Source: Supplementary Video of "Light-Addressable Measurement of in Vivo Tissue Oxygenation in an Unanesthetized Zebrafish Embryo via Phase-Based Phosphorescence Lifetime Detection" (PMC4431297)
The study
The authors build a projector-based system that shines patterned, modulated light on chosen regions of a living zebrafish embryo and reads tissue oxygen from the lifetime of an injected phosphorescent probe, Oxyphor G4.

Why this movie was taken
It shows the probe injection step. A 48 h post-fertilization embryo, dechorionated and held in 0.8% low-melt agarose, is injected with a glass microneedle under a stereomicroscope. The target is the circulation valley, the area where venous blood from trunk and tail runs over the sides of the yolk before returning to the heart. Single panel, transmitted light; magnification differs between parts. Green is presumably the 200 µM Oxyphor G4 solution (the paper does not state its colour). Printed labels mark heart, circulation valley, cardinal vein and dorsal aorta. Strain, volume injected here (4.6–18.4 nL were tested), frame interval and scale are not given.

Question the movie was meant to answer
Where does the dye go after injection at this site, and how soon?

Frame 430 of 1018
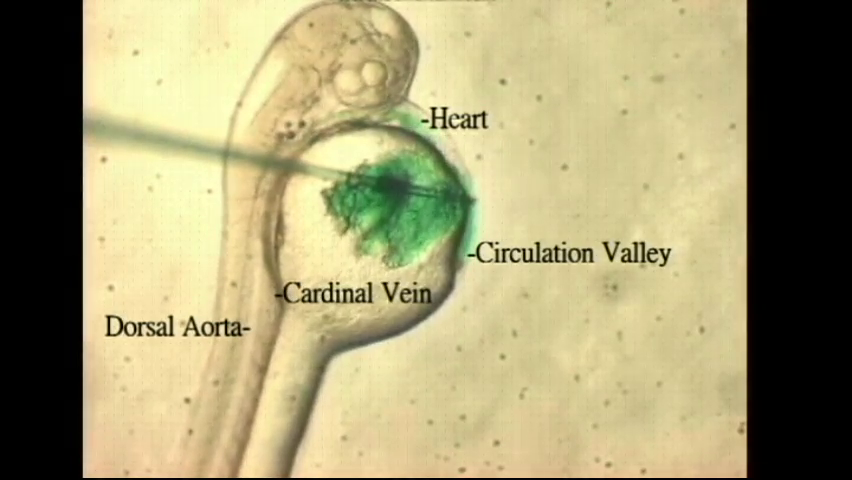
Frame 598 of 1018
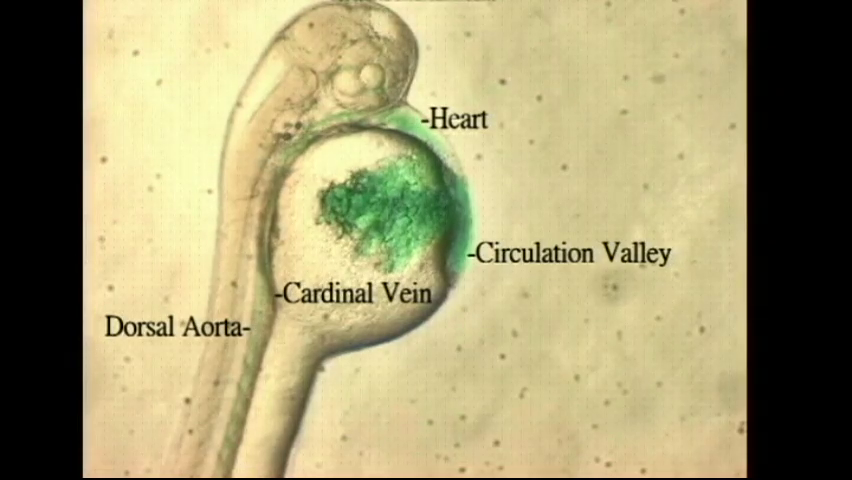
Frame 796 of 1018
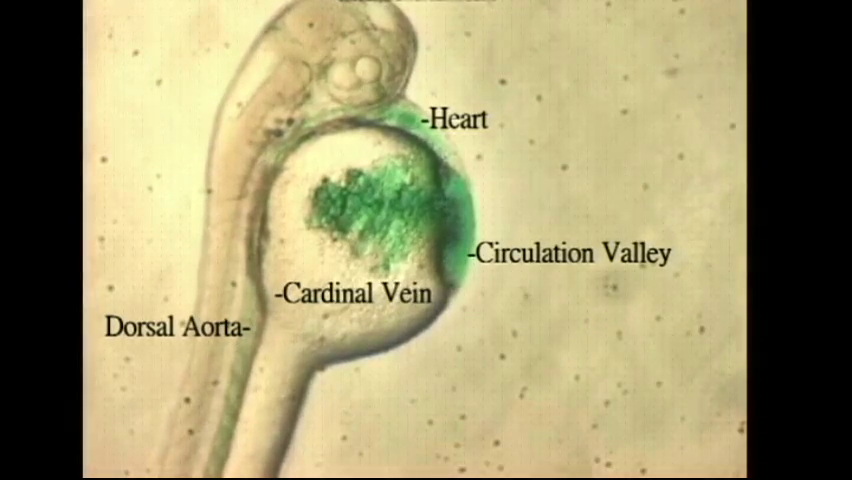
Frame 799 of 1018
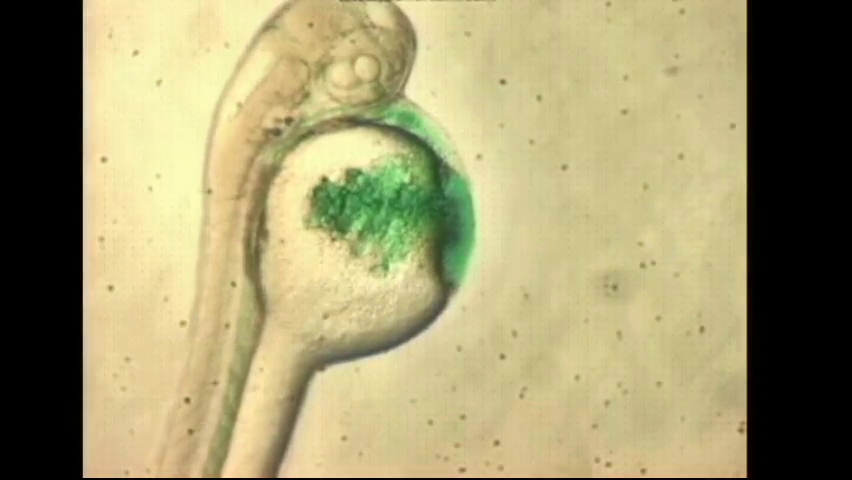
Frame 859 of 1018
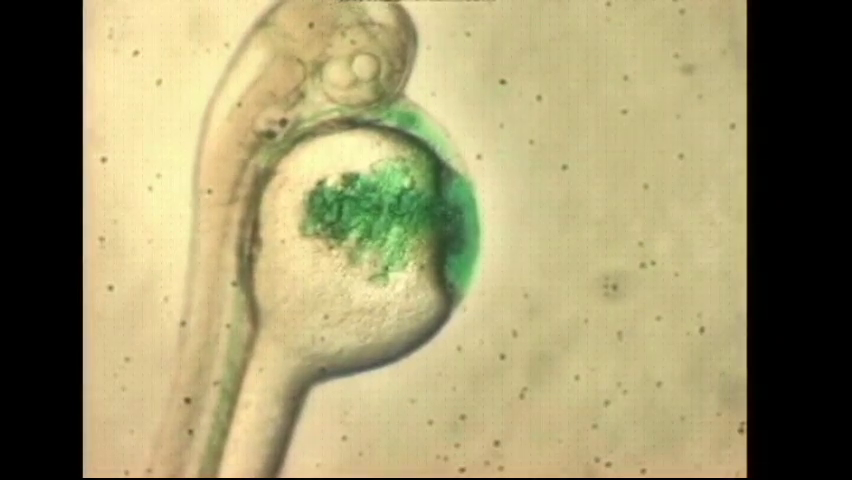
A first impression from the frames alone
Yolk deposit thins in its outer lobes while the valley pool fills: possible slow drainage from yolk to valley. At about frames 349-378 the deposit is fairly evenly dense. After needle withdrawal its outline persists, but the headward and tailward lobes look paler, while a dense band remains along the former needle path, ending opposite the valley crescent. Over the same period the crescent widens and becomes denser without a needle. The notes treat the yolk deposit as a sealed, static trap. An alternative is that yolk under tension squeezes probe through the internal puncture into the valley, making the yolk a slow-release depot. That would give a longer, uneven loading of the blood than a single injection. Focus and lamp drift could mimic the thinning, so this is a lead only.

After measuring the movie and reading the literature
Dye spilled in yolk may drain into blood
In the one embryo filmed, after the needle is pulled out the dye left in the yolk fades at its edges over about eight heartbeats while the blood pool beside the puncture gains dye, so some of the probe may be entering the blood through the hole in the yolk.

The movie follows a green probe injected at the circulation valley of one 48 h zebrafish embryo. The needle crosses the yolk, and much dye enters the yolk before the tip reaches the valley near frame 400. The paper's drawing shows this path. The first reader noticed that, after withdrawal, the side lobes of the yolk deposit pale, a central band stays dense, and the valley fills.

What does not fit comes first. With a fixed boundary the yolk loses more dye than the ventral side gains (-209 against +124). Whole-field steps at two frames are as large as the net yolk loss. My first focus control included printed lettering; the corrected one is steady in one yolk patch and falls about 19% in another. The dorsal tip of the deposit also gains dye. Flow through the puncture was never seen.

The observation itself holds in this one embryo. Over eight beat-long blocks in frames 505-713 the tailward lobe falls in every block, from 0.521 to 0.416, and the headward lobe from 0.518 to 0.460, while the band is flat. Clean dye-free boxes change by at most 0.011. The tailward loss is in red and not green. The steps do not carry the lobe trend, and the yolk's share of the dye, which cancels most of them, drops from 0.706 to 0.689.

Whether dye moves from yolk to blood is less certain. With the margin tracked, the yolk loses 531 units, the valley gains 434 and the sum changes 1.3%, but some pixels only change sides as the margin recedes. Structural support is that the pool grows mainly into space given up by the yolk and that a green neck crosses the yolk rim in the close-up. Yolk deformation, movement to the dorsal tip and recirculated blood all probably contribute.

I put drain-back through the puncture at about 55%. The driving force and the state of the hole are untested. 'Slow' is not supported: the window is about eight heartbeats, and a large deposit remains at the end and in the phosphorescence image.

The paper reports rapid dispersal and, in the text read, does not discuss the yolk deposit. The nearest paper opened found small dyes trapped after ordinary yolk injection. The practical point is modest: blood dose may not be fixed when the needle leaves.

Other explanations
1. Yolk deformation (about 25% as the main cause): the growing valley pushes the yolk inward and changes depth. For: ventral band texture moves -4.6 px or -7.5 px (optical flow); followed with the tissue, headward D falls only 0.517 to 0.488. Against: tailward D still falls 0.521 to 0.434 when followed, and in-plane motion there is compression (divergence -0.23), which should darken it.
2. Redistribution inside the yolk, lobes to dorsal tip (about 15% as the main cause; probably part): tip rises 0.363 to 0.467, slope +0.0150+-0.0016 per beat, +24-27% in material-following sums. Against: in those sums the tip gains 62-68 units while the two lobes lose about 256-304 and the band does not gain.
3. Recirculated or pooled dyed blood filling the valley: not excluded as a major part of the valley's gain; trunk vessels rise 0.06 to 0.12. It cannot drain the lobes, and vessel D (about 0.1-0.16) is below the valley's, though path lengths differ.
4. Focus, lamp, compression or bleaching (about 5%): explains the steps and spoils frames after 715, but not a steady, red-specific lobe loss with a flat band. The headward red drop at 465-495 (0.785 to 0.336) has a matching green change and is optical or needle-related.
5. Condensation of dye between yolk globules: texture sharpens (8.4 to 9.5-10.2), but upper percentiles fall and flattening correction keeps the loss.

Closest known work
Nearest: PMC8190279 (opened, passages): fluorescent compounds injected in the 3 dpf yolk sac mostly did not redistribute over 48 h and may be entrapped. Same: dye placed in yolk. Differs: no puncture from yolk into a blood space, and the opposite outcome.
PMC7582563 (opened, passages): yolk-sac injection gave far fewer drug metabolites than vascular routes; no yolk-to-blood leak in the passages read.
PMC4585009 (opened, passages): circulation valley and yolk treated as separate routes, phenol red used to confirm the site.
PMC3206475 (opened, passages): names the yolk circulation valley as an injection site at 2 dpf.
PMC10599014 (opened, passages): Duct of Cuvier injection, badly injected larvae discarded, no cause given.
Left as new: a measured lobe-by-lobe loss beside a valley gain after through-yolk injection, in one embryo. Nine searches match titles and abstracts only, so methods notes could be missed. Backflow along an injection track is a familiar nuisance (general knowledge, no citation found).

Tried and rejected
Free-yolk focus and null boxes of checks: withdrawn because they include the printed label; replaced in a check. Frames after 715: rejected for mass balance. Red absorbance alone: rejected as primary because refraction changes it with green. Valley values at rows 250-262, x from 467: contaminated by the 'Circulation Valley' label, so the last column of the a check valley profile is not used. Close-up frames 961-1017: all dye regions rise together with lamp gain, so no late drainage rate. Tracked-margin balance: kept only beside the fixed-boundary figures. Material-following sums: secondary, since the flow field is uncertain. Absolute time: no frame rate, heartbeat used as clock.

